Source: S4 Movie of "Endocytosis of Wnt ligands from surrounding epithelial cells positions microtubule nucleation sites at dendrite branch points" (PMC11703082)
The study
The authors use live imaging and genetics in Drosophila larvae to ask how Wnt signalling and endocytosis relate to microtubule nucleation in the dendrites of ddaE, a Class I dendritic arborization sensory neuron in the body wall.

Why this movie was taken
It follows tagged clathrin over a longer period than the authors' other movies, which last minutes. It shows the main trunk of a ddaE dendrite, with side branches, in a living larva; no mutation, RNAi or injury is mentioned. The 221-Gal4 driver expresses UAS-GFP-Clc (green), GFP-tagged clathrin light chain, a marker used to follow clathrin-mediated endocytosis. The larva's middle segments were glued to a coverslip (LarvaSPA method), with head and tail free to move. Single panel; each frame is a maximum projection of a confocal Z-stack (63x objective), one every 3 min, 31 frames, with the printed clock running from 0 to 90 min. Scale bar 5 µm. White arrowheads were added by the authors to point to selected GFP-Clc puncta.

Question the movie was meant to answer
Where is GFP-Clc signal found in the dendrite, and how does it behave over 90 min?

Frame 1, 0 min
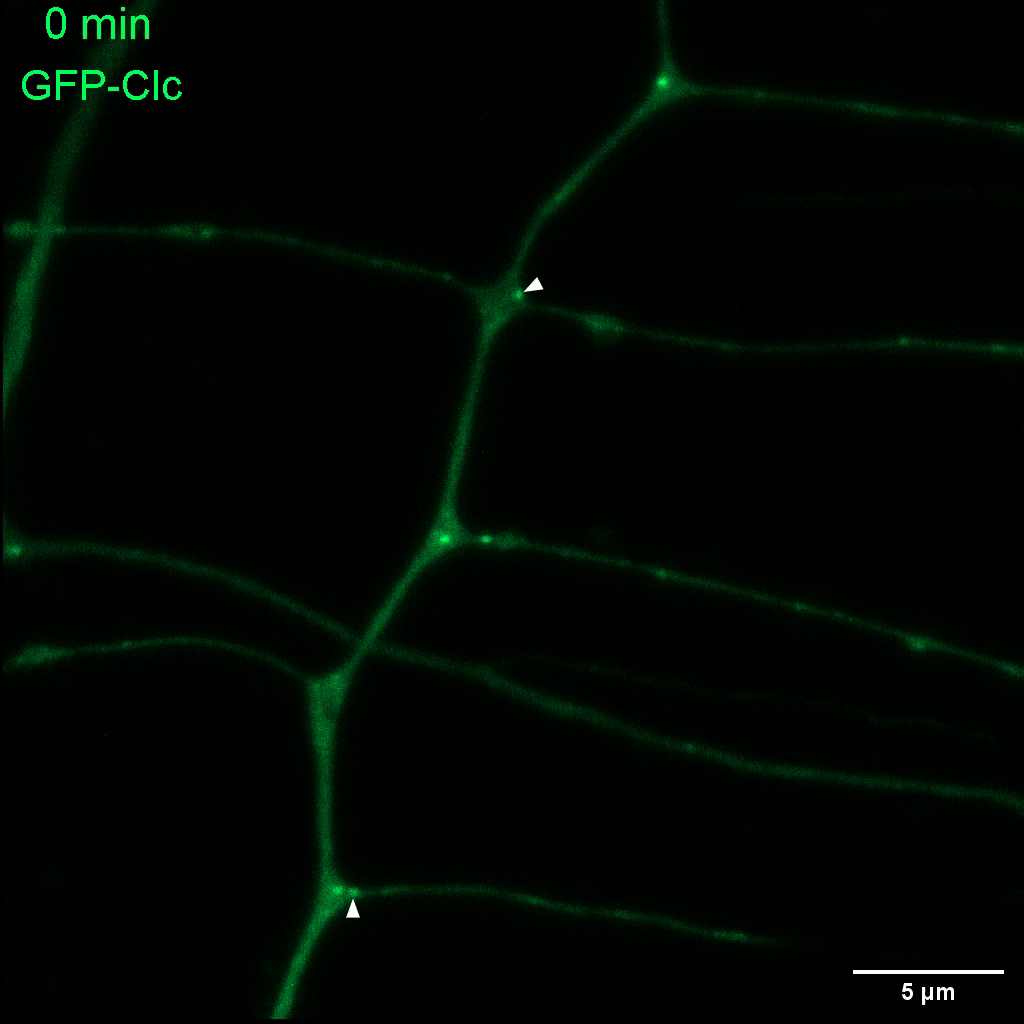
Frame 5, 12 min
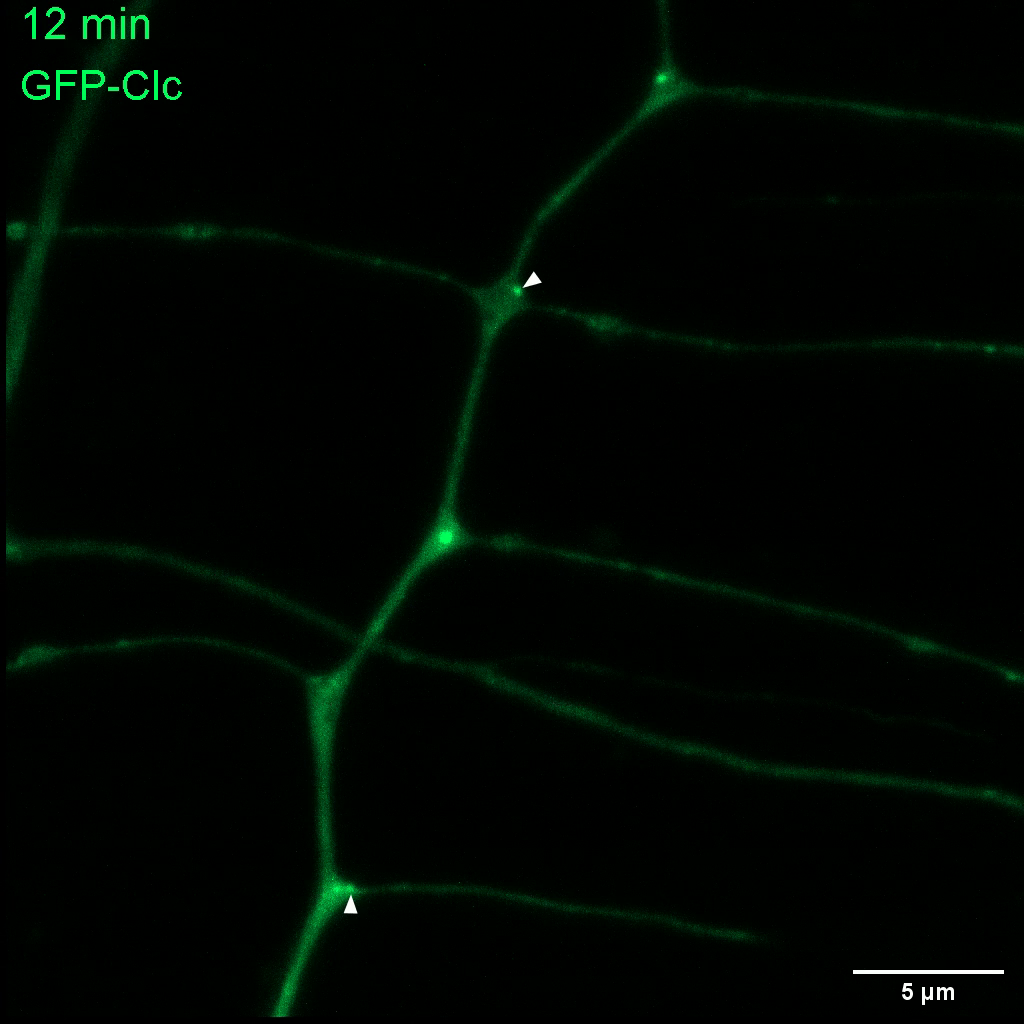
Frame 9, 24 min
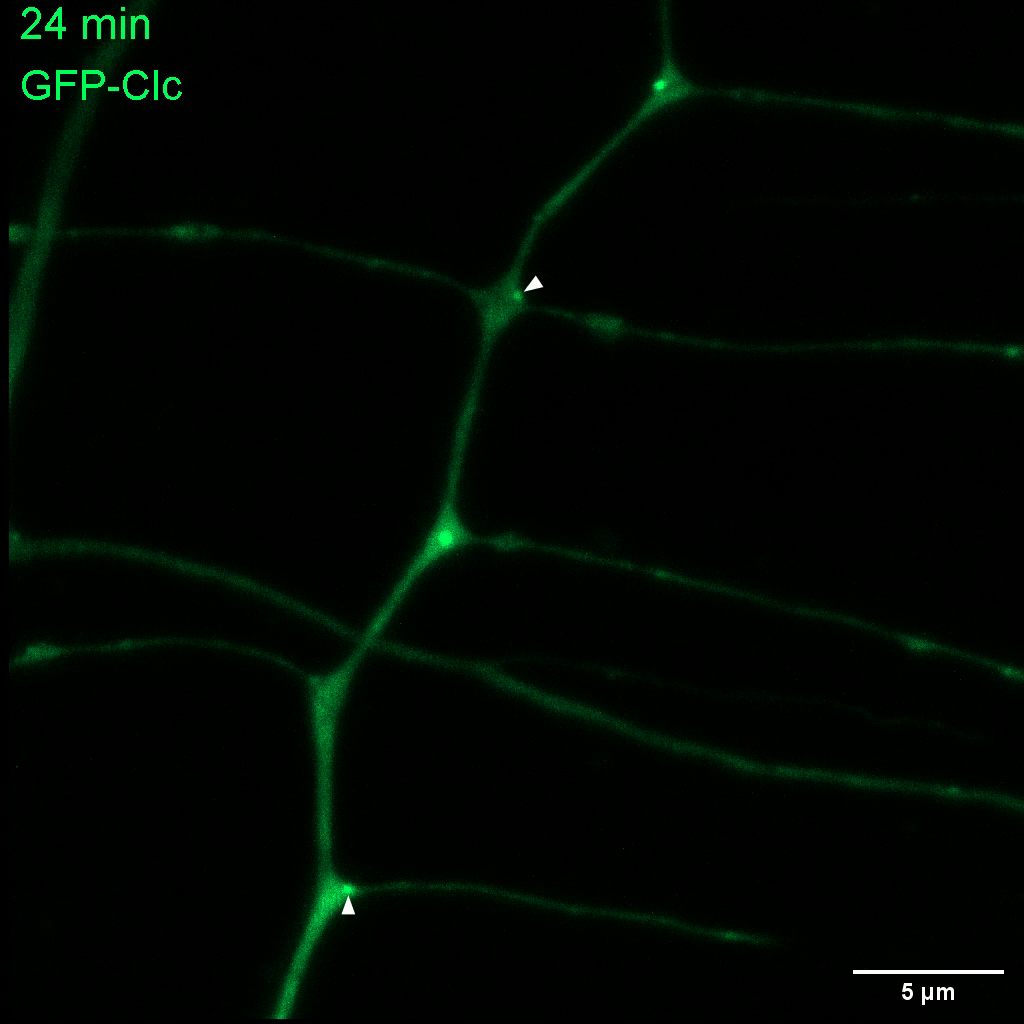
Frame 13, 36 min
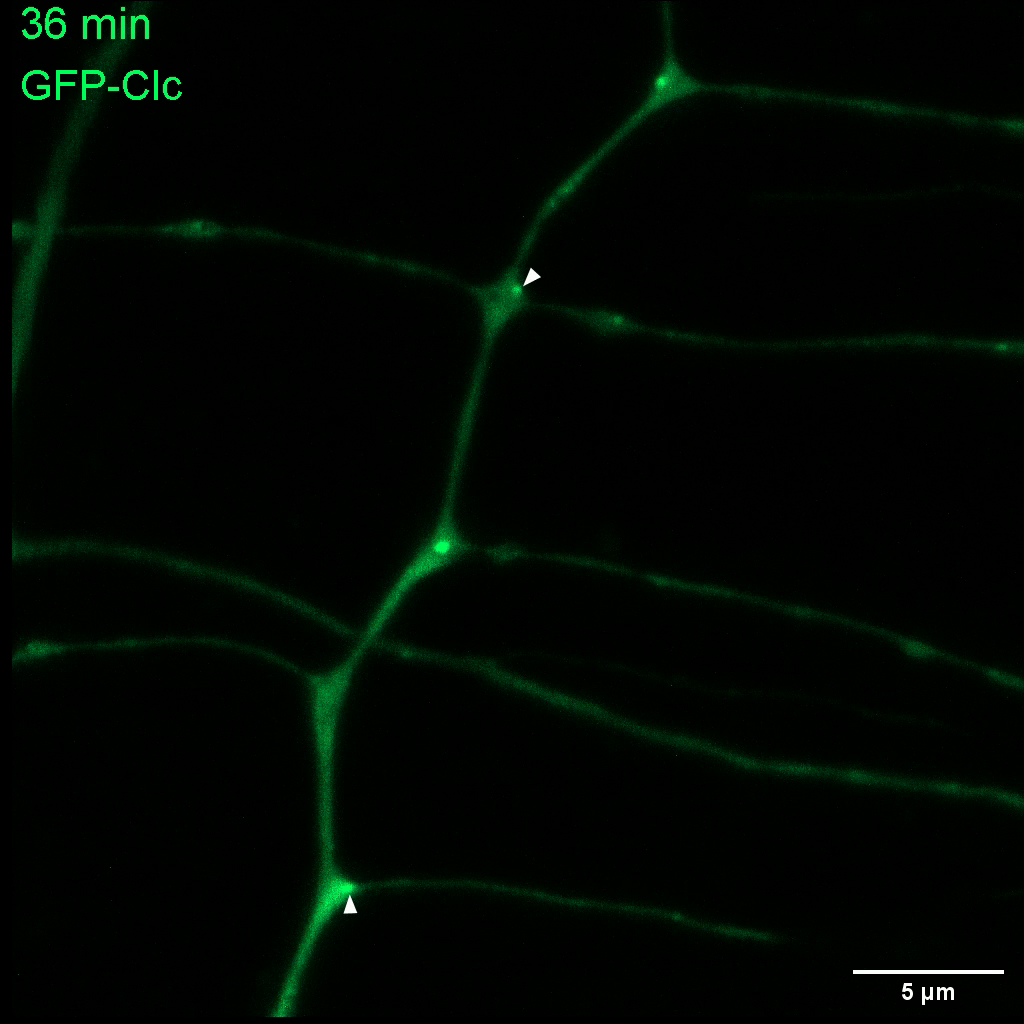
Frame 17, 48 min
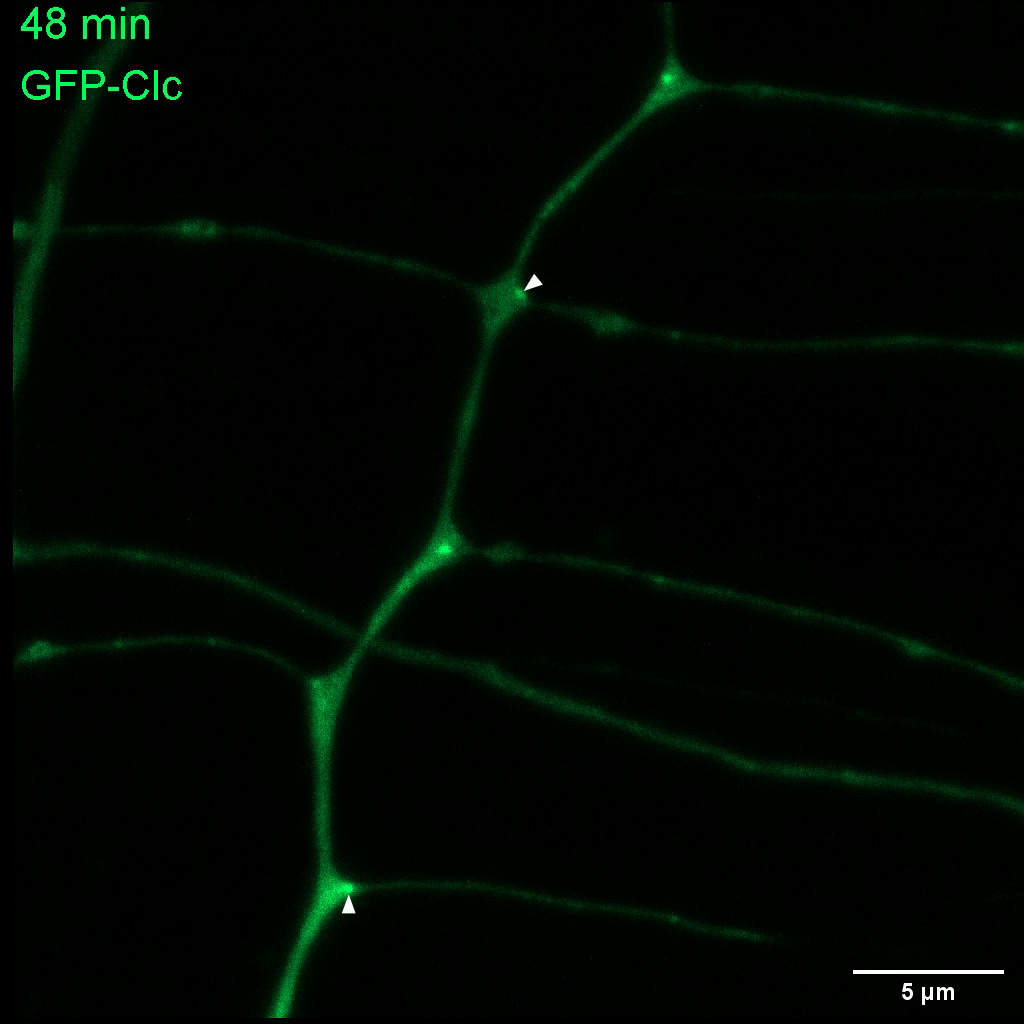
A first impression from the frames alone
A side-branch clathrin punctum is replaced by a junction spot that keeps growing after the second punctum is gone. Frames: a compact punctum about 1.4 µm inside the side branch at 0 min is followed by one at the junction edge at 3 min and one beside the resident spot at 6 min. A single brighter spot remains from 9 min. That spot keeps enlarging to about 21 min, then shrinks somewhat. Knowledge: single clathrin pits are diffraction-limited and short-lived, so a spot this broad and lasting is not one ordinary pit. Inference: a clathrin-bearing carrier may move from the branch into the junction and dock, and its arrival may prompt more clathrin recruitment. Alternatively, the branch punctum disassembled and the junction hotspot grew independently. A simple merger does not explain the late growth. If delivery seeds growth, branch-point hotspots could be fed by traffic from side branches.

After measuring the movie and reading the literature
Clathrin spots merge at a dendrite junction
In one junction of one nerve cell a small clathrin spot appears to join a larger one, as the authors already show, and the junction then brightens for about 15 minutes, but a neighbouring junction brightens as much over the same time, so nothing shows that the arrival caused it.

What cannot be tested comes first. The movie has one such event, in one junction of one larva, at one frame per 3 min. It cannot show that the dot seen at 0, 3 and 6 min is one object, that it fuses with the patch, or that its arrival causes growth.

What is seen: dendrite branch points hold long-lived clathrin patches and small clathrin dots. A dot lies 1.3, 0.6 and then 0.5 µm from the middle junction patch, with roughly constant brightness, and is gone at 9 min. The patch then equals patch plus dot: 28.7 against about 31 by clipped sum, and 34.9 against about 33 by a fit that leaves out clipped pixels. A merger explains the first step, and the compact rise is the largest of the five junctions (6.2 against at most 2.6 in the same window).

The junction then brightens further to about 21-33 min, by roughly 6% to 40% over the merged sum for the spot, depending on method. Display clipping exaggerates its apparent size and also hides true compact gain. In a wider disk that tolerates splitting, signal after frame 4 rises by 31, but its compact part by only 2.3, inside the later scatter of 3.4. Most of the late rise is thus broad junction signal. I infer unresolved puncta and diffuse protein; the patch does resolve into two or three subspots at frames 14, 19 and 22.

Is the rise special? One of four other junctions rises as much over the same frames (+43.0 against +41.7; the others +22.0, +13.3 and +2.6). Against my reading, no later window in this junction matches the early rise (at most +16.4), and the matching junction climbs to the end, while this one falls back. My first comparison, a jump at frames 19-20, was spot splitting and is withdrawn. Shaft widths are flat, so gross focus change is unlikely.

The five other movies opened last about 1.5 min or less and cannot test the growth. S3 shows dots changing place within seconds, so arrivals between frames would be missed.

The authors report the core event: S4 Fig B shows this junction at 0, 6 and 9 min, with a dot that merges and brightens the patch, and the text says patches exchange with moving puncta. Fluctuating, exchanging long-lived clathrin is known in hippocampal dendrites. What remains new is one brightening of untested cause. Seeding by delivery stays possible, at about 10%.

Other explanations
1) Delivery seeds recruitment. For: order in time; largest episode of this junction follows the arrival. Against: n = 1; 1 of 4 other junctions rises as much in the same window; compact gain after frame 4 is small (2.3, within the later SD of 3.4). At frame 30 two side puncta lie near the spot and frame 31 shows no growth, but only one frame remains. About 12%.
2) The dot vanished in place and the patch grew on its own. For: 3-min gaps; a single 9-min value decides the merger, and patch steps are often 3.7, against the 6.3 seen. Against: stepwise approach, sum matches. About 15%.
3) Focus, drift or display. For: clipping inflates size; in single-plane S3 the three stationary spots vary together (r 0.82-0.89), probably focus; several S4 junctions brighten together early, which could be partly imaging. Against: Z projection; shaft widths flat; the rise differs widely between junctions (2.6 to 43.0). About 8% as whole cause.

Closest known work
PMC11703082 (opened, passages and figures): same event, same movie, called a merger that brightens the patch. Left over: the later brightening, n = 1, mostly not compact. PMC8813055 (opened, passages): nearest other paper; rat hippocampal dendrite shafts have large long-lived clathrin structures, some with large fluctuations (CV 0.16), rare budding, small fast-moving particles, 76% GFP-CLCa recovery in 20 min (tau 13 min); differs in no branch points and no described arrival-then-growth. PMC2731173 (opened, passages): coated plaques last 271 s against about 60 s for pits, non-neuronal cells. PMC5511353 (not opened, abstract): flat lattices associated with pits.

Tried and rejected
My first argument, that the patch swings just as much later, failed: the frame 19-20 jump is spot splitting seen through a small aperture, and in a split-tolerant disk no later window here matches the early rise. The idea that puncta leave into the trunk was dropped: the trunk stays bright. Clipped sums give only lower limits; free-background fits fail at frames 8, 10, 12, 29, 30; DoG counts and nearest-neighbour tracking in S3 were too noisy to use. Control coordinates in a check were misplaced and replaced; the a check crop missed the junction. Compact measures at two other junctions are affected by arrowhead masks.

